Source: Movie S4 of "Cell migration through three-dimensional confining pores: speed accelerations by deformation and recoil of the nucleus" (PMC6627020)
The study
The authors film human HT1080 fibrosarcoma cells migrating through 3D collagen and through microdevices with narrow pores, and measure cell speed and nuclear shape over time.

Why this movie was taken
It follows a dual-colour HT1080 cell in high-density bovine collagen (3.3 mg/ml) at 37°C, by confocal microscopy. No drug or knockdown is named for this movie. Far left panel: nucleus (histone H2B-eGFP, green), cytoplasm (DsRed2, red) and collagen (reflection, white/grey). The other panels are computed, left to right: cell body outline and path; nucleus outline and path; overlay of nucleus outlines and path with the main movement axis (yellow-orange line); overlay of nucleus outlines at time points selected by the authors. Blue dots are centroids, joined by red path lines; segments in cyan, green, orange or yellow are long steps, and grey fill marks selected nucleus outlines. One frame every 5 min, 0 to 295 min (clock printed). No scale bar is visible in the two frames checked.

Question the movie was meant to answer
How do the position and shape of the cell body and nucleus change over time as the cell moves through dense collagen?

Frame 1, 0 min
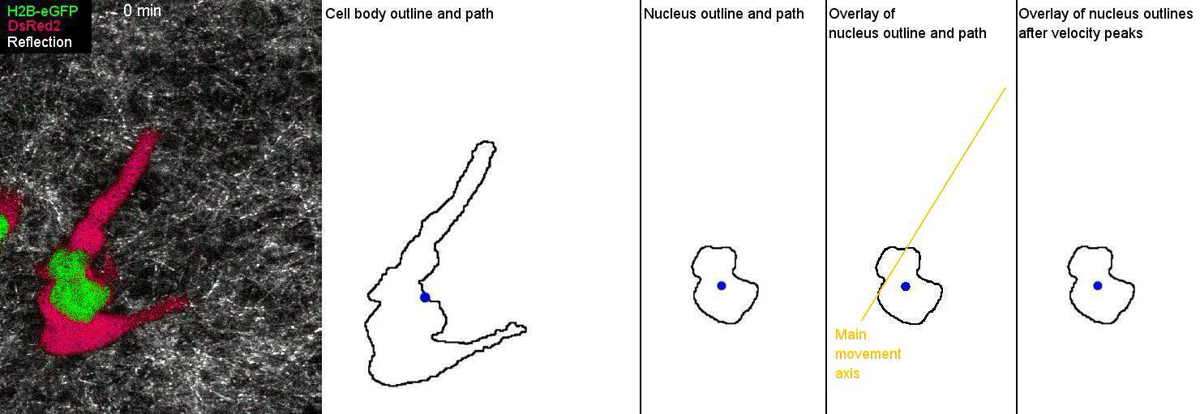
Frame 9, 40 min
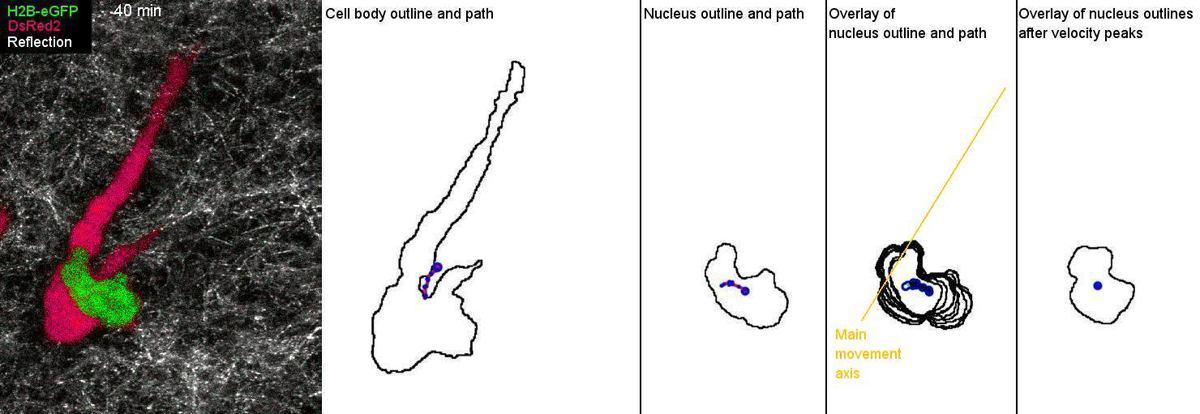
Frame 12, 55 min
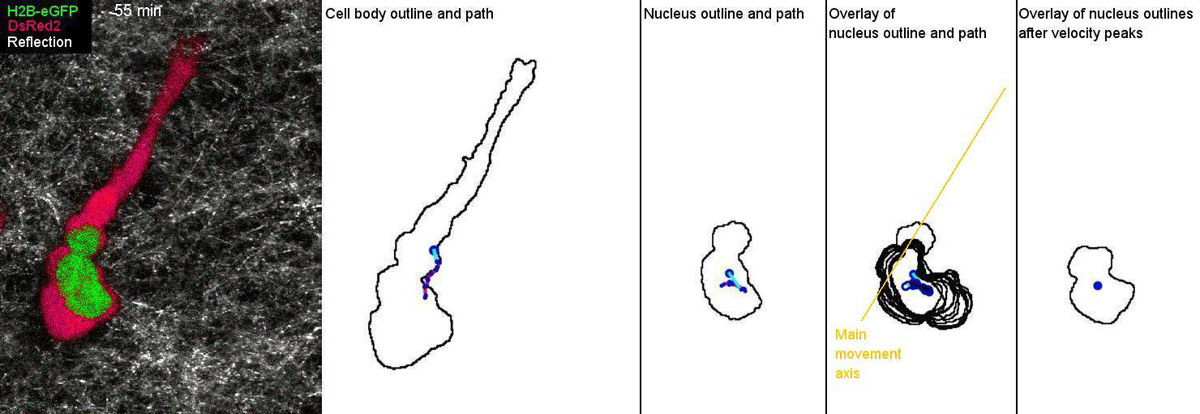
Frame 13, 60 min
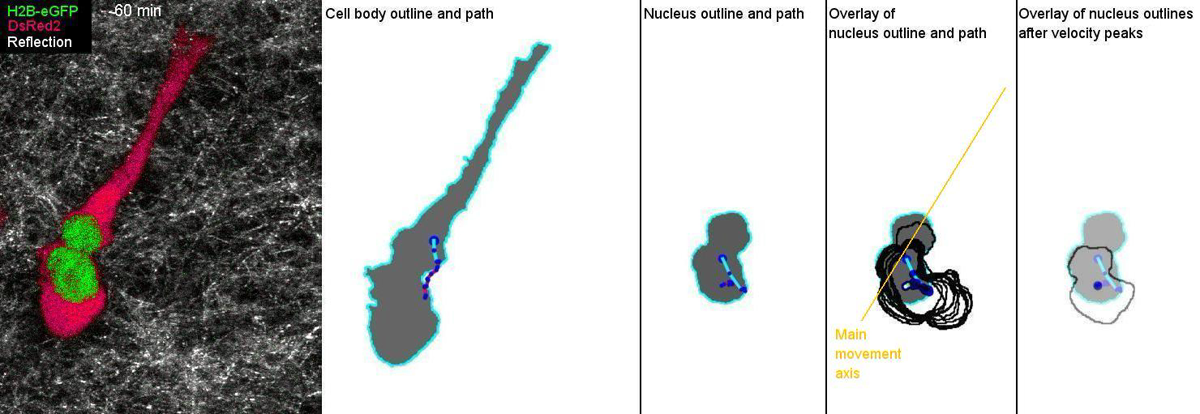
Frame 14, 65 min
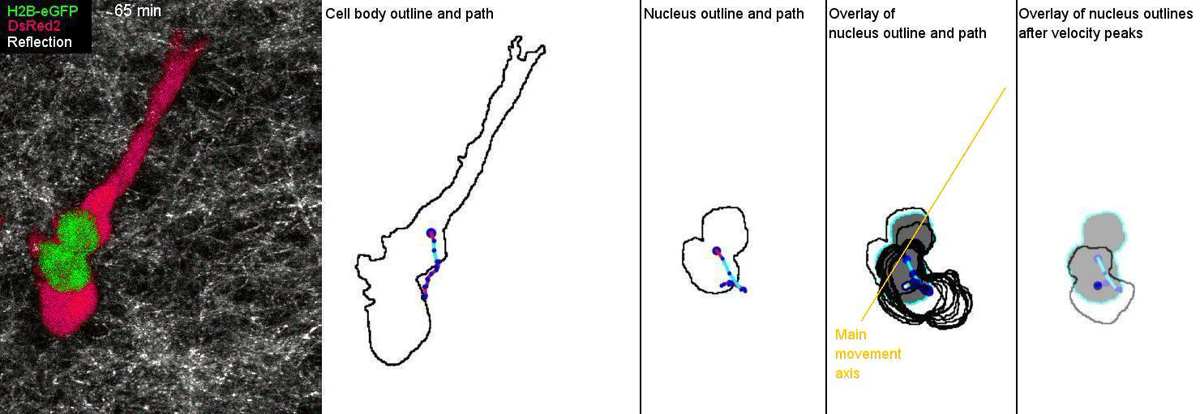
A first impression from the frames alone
The nucleus may zigzag: its lateral lobe and main notch switch flank at each successive stall. Seen: the main sideways lobe or notch is on one flank at 0-50 min, the opposite flank at 65-100 min, the first flank at about 110-155 min, the opposite flank at about 165-235 min (crosswise nucleus, then the notch at the lost branch), and the first flank again from 240 min. The notes treat each detour singly and do not mention this order. Inference: each release could swing the rear lobe past the axis so that it lodges behind the next obstacle on the other side, or the cell could alternate its side protrusions, like a left-right steering cycle. Five episodes in one cell could alternate by chance, and the choice of what counts as the main flank is partly subjective.

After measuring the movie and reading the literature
A squeezed nucleus swings from side to side
In one cancer cell crawling through dense collagen, the bulge of the squeezed nucleus lay right, left, right, left and right in five successive pauses (4 of 4 changes), but two of the five sides depend on how direction is drawn and the side changed only 12 times in 21 in twelve other cells, as chance would give.

The nucleus of this fibrosarcoma cell moves in bursts. Between bursts it stalls, bends and bulges to one side. The first reader proposed that the side switches at each stall. I segmented every frame and bounded the stalls by the largest nuclear steps, which are the authors' peaks (Fig 2c).

Against the drawn axis, the rear of the nucleus lies right, left, right, left, right: 4 of 4 changes, in one cell. The calls are uneven. In the first stall the notch is on the midline, and in the third the lobe is only about 2 px off-axis although its notch is steadily right. Moving the axis below 10 or above 40 degrees breaks the lobe order; the notch order breaks from 35 degrees. Other measures give 3 of 4. A fair coin gives this order, starting on either side, one time in sixteen; other chance models range from 0.01, post hoc, to 0.12. Drift and repeated frames do not explain it.

It does not stand out elsewhere. In twelve nuclei of Movie S2 the lobe changed side in 12 of 21 transitions and the notch in 11. Those nuclei are less lobed and sit in another gel, so a moderate bias is not excluded.

The cause is untested. A swing across the axis at release fits one of four transitions, at 240 min, and even there a dim lobe was already visible beforehand. In the others the new lobe filled over many minutes. I considered that the nucleus fills whichever side pocket already holds cytoplasm. The later lobe site did contain cell before nucleus in all five stalls, but the mirror site was mostly as full or fuller just before and at onset, so this does not predict the side and I do not claim it. A left-right cycle like that of crawling amoebae and microglia (PMC3110194; PMC2920832) has no positive support here; branches stood on both sides during one left stall. Movement of nuclear material through the imaging plane cannot be checked.

The source paper already states that nucleus and cell show lateral 'swinging' about the main axis, citing this movie, and draws the outlines and path. It does not give the order of sides. The solid part is therefore in the paper. The added part, a regular switch, rests on four transitions in one cell and is not separated from chance. Blind scoring of signed flanks in 3D recordings of many cells is the missing test.

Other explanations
1. Rear lobe swings past the axis at release and lodges opposite (about 10%). For, 1 of 4 transitions: at 235-240 min nuclear cover of the right lobe site jumps 0.25 to 0.91 in one frame; the mirror site loses nucleus in that step (0.48 to 0.38). Against, 3 of 4: after release at 55-65, 105-110 and 160 min the new lobe fills over 15-25 min. At 55 min the right lobe is nearly gone (0.10) while the left site is still empty until 70 min.

2. Left-right protrusion cycle (about 8%). For: such zigzags are known in amoebae and microglia; S2 interval still includes about 0.75. Against: side branches are present on both sides at 90-105 min; cytoplasm did not predict flank. One cell.

3. 3D rotation or nuclear material entering the plane (about 12%). For: a dim right-lower lobe is visible at 230-235 min before the bright one at 240; mean area runs 2857-3661 px between episodes. Against: sampled integrated green stays at 406-484 (arbitrary units). Untestable from one displayed plane.

4. Drift, repeated frames or segmentation error: not supported.

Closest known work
PMC6627020 (source, opened): nearest; same cell, lateral swinging stated and drawn. Left as new: only the signed order in one cell, not separated from chance.

PMC3110194 (opened at passages): amoebae and cultured microglia tend to turn opposite to the previous turn. Same: alternating sides. Differs: path turns in flat culture, no nucleus, no confinement.

PMC2920832 (opened at passages): Dictyostelium splits pseudopodia right and left alternately (about 0.74-0.77 in many strains). Differs: protrusions, no nucleus.

PMC9376816 (opened at passages): nuclei pass thin posts with deep notches between lobes. Same: lobe-and-notch shape. Differs: no side order in the passages read; motion unimpeded.

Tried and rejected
A check used a text letter as the 'axis'; its axis values were discarded and redone in a check. Outline skewness was near zero in pauses 1 and 4 and was not used. Nuclear centroid position alternates in sign at about 30 deg but two of the five pauses are within 1-3 px of the mean, and signs fail at 25 and 35 deg. Pre-existing cytoplasm as the cause of side: rejected by the mirror control; counts of front cytoplasm by side were mixed. Microdevice movie: no series of confined stalls of one nucleus between known obstacles.

Corrected from the earlier draft: the statement that the centroid order is lost along the local path was wrong, and the side-pocket mechanism is withdrawn.

